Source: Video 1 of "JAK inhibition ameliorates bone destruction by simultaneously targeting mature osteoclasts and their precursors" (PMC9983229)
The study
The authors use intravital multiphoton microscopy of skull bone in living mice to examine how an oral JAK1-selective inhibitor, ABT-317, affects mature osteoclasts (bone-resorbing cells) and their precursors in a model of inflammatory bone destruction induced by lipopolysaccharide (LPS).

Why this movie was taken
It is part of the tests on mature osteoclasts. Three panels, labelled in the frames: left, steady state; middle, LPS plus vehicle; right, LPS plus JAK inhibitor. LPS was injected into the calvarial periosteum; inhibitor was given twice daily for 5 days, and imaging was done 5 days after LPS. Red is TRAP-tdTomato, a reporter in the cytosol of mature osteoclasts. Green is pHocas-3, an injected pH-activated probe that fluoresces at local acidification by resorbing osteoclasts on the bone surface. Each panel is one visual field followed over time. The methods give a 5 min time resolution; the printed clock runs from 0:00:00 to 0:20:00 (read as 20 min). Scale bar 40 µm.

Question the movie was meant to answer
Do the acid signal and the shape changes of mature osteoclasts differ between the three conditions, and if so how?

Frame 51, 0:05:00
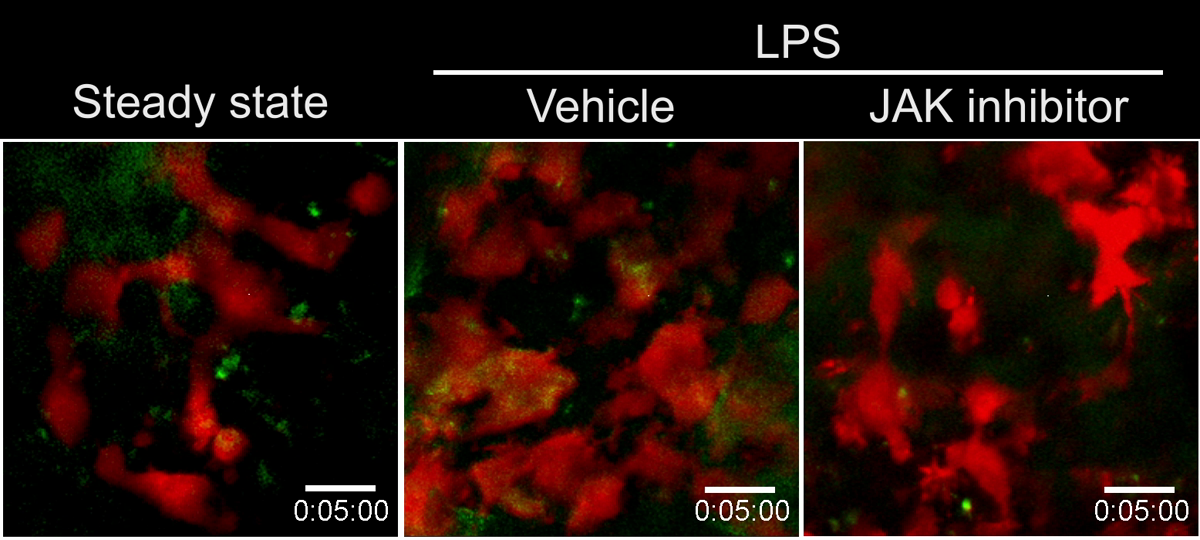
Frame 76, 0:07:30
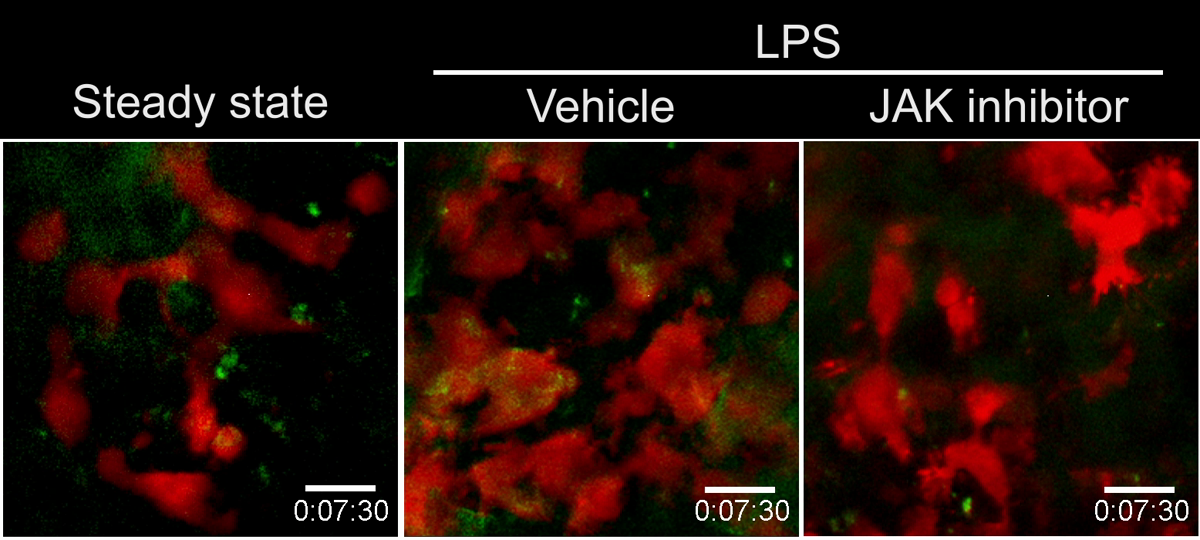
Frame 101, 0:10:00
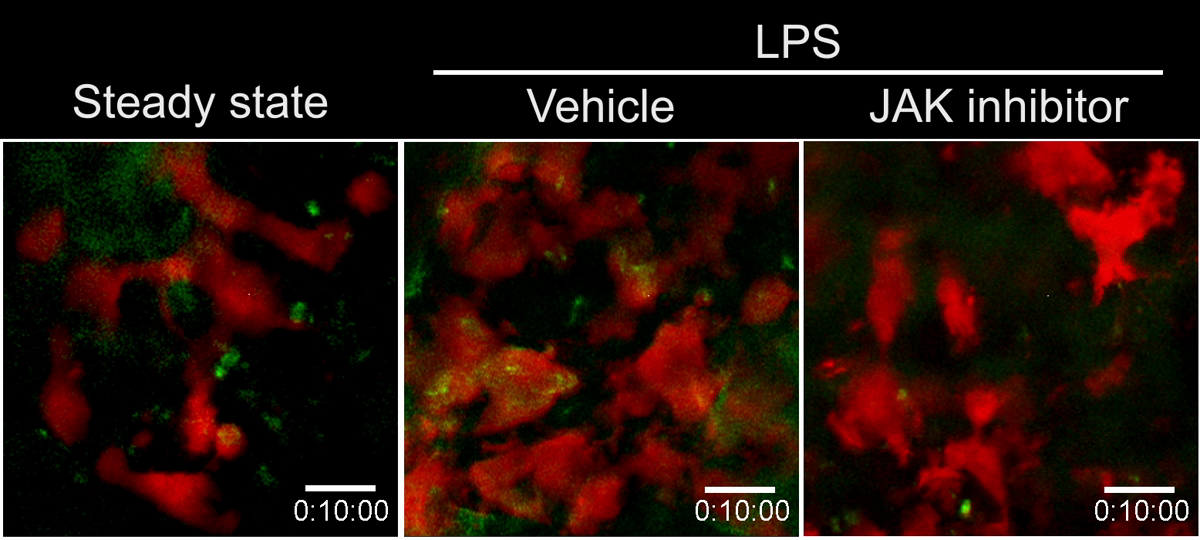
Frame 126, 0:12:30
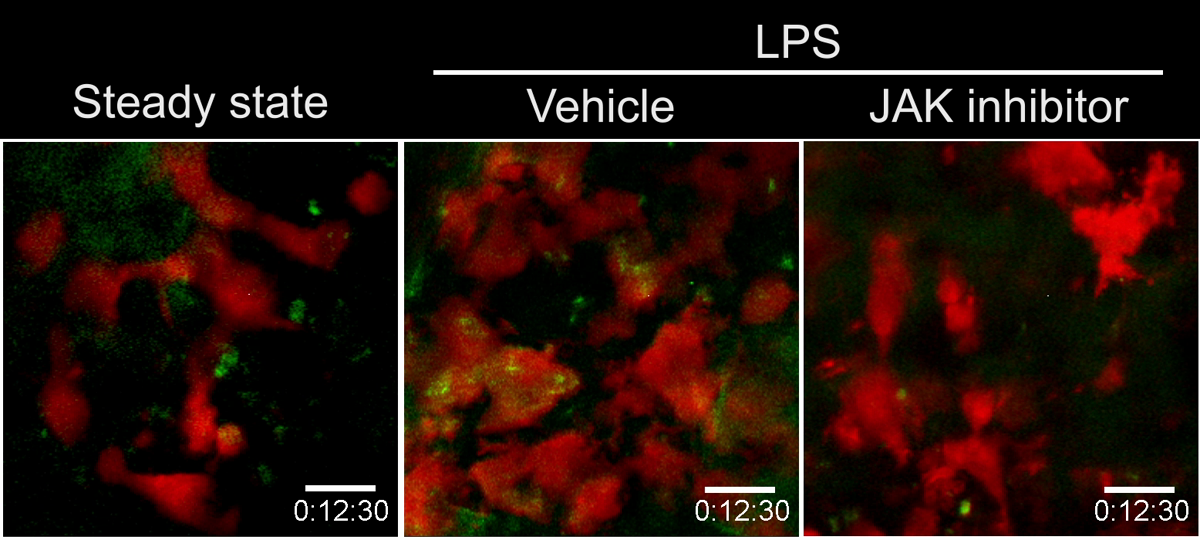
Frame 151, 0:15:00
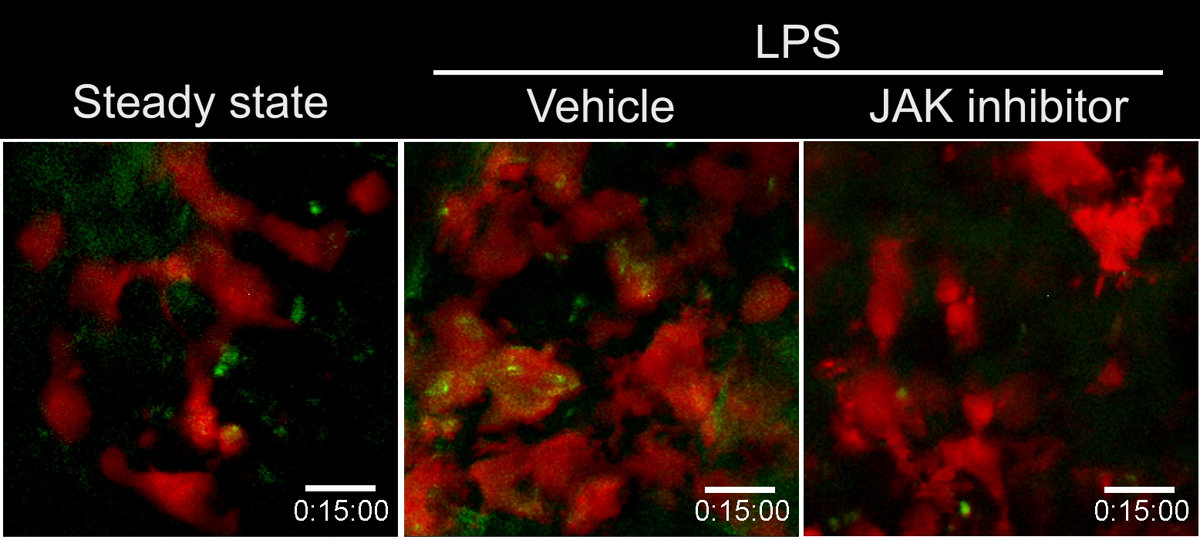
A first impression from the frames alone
Separation events recur in several bodies, so fragmentation may be a state of the whole field. Seen: the long process parts near 5:00 to 5:30, the two-lobed cell separates around 16:00 to 17:30, and the far patch sheds or uncovers a smaller piece late on. No comparable break is obvious under vehicle. Established: osteoclast fission into smaller daughter cells is reported in other intravital work, as cited in the notes. Inference: JAK1 blockade could favour division of large osteoclasts into smaller cells rather than simply slow them, which would suit the separated cells already present at 0:00. Early apoptosis or photodamage could produce the same set of events, and one field cannot attribute it to the drug.

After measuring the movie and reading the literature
Cells pull apart in one JAK-inhibitor film
In the single field filmed under the JAK inhibitor, one retracting bone-resorbing cell leaves a shrinking piece behind and one pair of touching round bodies moves apart, but the film does not show cell division, and most of the apparent field-wide excess of breaks can be produced by dimming alone.

The tests that would show cell division, counting nuclei, following the pieces and repeating across mice, cannot be run on this film. What can be said is narrower than the first reader's claim.

Seen: in the single JAK-inhibitor field, 2 cell systems come apart. The branched cell at upper right withdraws, losing 39% of its area, and the process tying it to a distant patch snaps at about 5:00-6:00. Nearer the centre, two touching lobes separate between 15:00 and 18:00 into round bodies of about 14 and 13 µm.

The third example is not independent: the far patch is the piece cut off from the branched cell. It stays in place, halves in area and has a small fragment beside it, more like a stranded process or failing fragment than a motile daughter. Another narrow neck in the field holds, and a vehicle cell's tail also pulls off one neighbour while remaining joined elsewhere.

A state of the whole field is not supported. The counter gave 36 splits and 12 merges in the JAK-inhibitor panel against 12 and 16 under vehicle. But that panel dims by 30% and vehicle does not. When I faded the vehicle film by the same amount it gave 28 and 10, so most of the excess needs no biology. What survives brightness correction at three or more thresholds is 3 sites against 0 and 0, and these belong to the same 2 systems.

The likeliest reading is retraction and movement. The source paper reports greater osteoclast motility under the drug than vehicle, interpreted as more non-resorbing cells. This field deforms more (0.24 against 0.15), although dimming may inflate that, and its steady-state companion (0.14) does not match the paper's higher group mean. The two-lobed body may be two cells or one: a groove is visible early, but at other times there is no dip between lobes.

Fission itself is known. Stretched links between osteoclast compartments snap in culture, and in mice fission follows RANKL and is suppressed by blocking it. The authors expect JAK1 inhibition to reduce IL-6-driven RANKL, which would predict less fission. Figs 1, 4 and S1 show no separations or counts of them.

Only the setting is new: two separations in one field under a JAK1 inhibitor. Cause, survival of the pieces and any drug effect are untested.

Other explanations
(a) True osteoclast fission in at least one event, most plausibly the two-lobed body: about 10%. For: clean separation; no dip at some earlier times; thresholded signal 316k to 270k by 16:00. Against: 211k at the end, a one-third loss, whereas published fission preserved total volume; a groove is visible from about 2:30; no nuclei or follow-up. 2D intensity is not volume, so this does not settle it.

(b) Dimming, bleaching or depth change as the main cause at the 2 cell systems: about 15%. For: panel mean red 56.6 to 39.7 while vehicle is flat; median signal ratio 0.74 v 0.96 in both controls, 6.9% of pixels lost; fading vehicle makes 28/10. Against: these sites persist at three or more thresholds after correction, which faded vehicle never gives (3 v 0); the lower lobe changes position; the upper lobe's peak stays high (205 to 192). A moving bleaching-free depth reference is lacking.

(c) Early death or photodamage: about 10%, chiefly the far patch. For: halving of area, rounding, a small fragment. Against: the two-lobed ends exceed 5 µm and one moves, while laser-killed fragments were below 5 µm and immobile. No death reporter.

(d) Field-wide drug-driven division: about 3%. One field, 2 cell systems, one neck that holds, a partial break under vehicle, and the excess largely copied by fading.

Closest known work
Nearest: PMC7938889 (opened). Intravital osteoclast fission into motile daughters over 5 µm; 0.61 per hour with soluble RANKL, not detected untreated, 0.07 per hour with OPG:Fc. Same: red bodies separating in living bone. Differs: tracked over hours with two reporters; no JAK inhibitor.

PMC3349023 (opened): in culture, osteoclast compartments joined by thin tubes move apart until the tube breaks, and may re-fuse. Same: a stretched link snaps. Differs: in vitro, nuclei followed, no drug.

PMC3397214 (opened): reply letter, fission within a few hours or less.

PMC6443987 (opened): anti-IL-6R and anti-TNF switch resorbing osteoclasts to non-resorbing in the LPS model; no separations in the passages read.

PMC9983229 (source, opened).

What is left as new: only the setting, two separations in one field of inflamed bone under a JAK1 inhibitor. PMC10299676 and PMC9718877 were listed by search, not opened.

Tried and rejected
Summed split excess as evidence of a field state: rejected, since fading vehicle to 0.70 yields 28/10 against 36/12 in the JAK-inhibitor panel. Object counts per frame: too threshold-dependent. First event counter crashed and was rewritten. Lateral drift: below 1 px. Far patch as an independent cell: it is the detached end of the branched cell. Spindle-cell neck as a further break: bridge does not fall. Repetition in Videos 2 and 3: other cells and reporter. Acid signal at the separating bodies: no obvious green focus, judged by eye only.

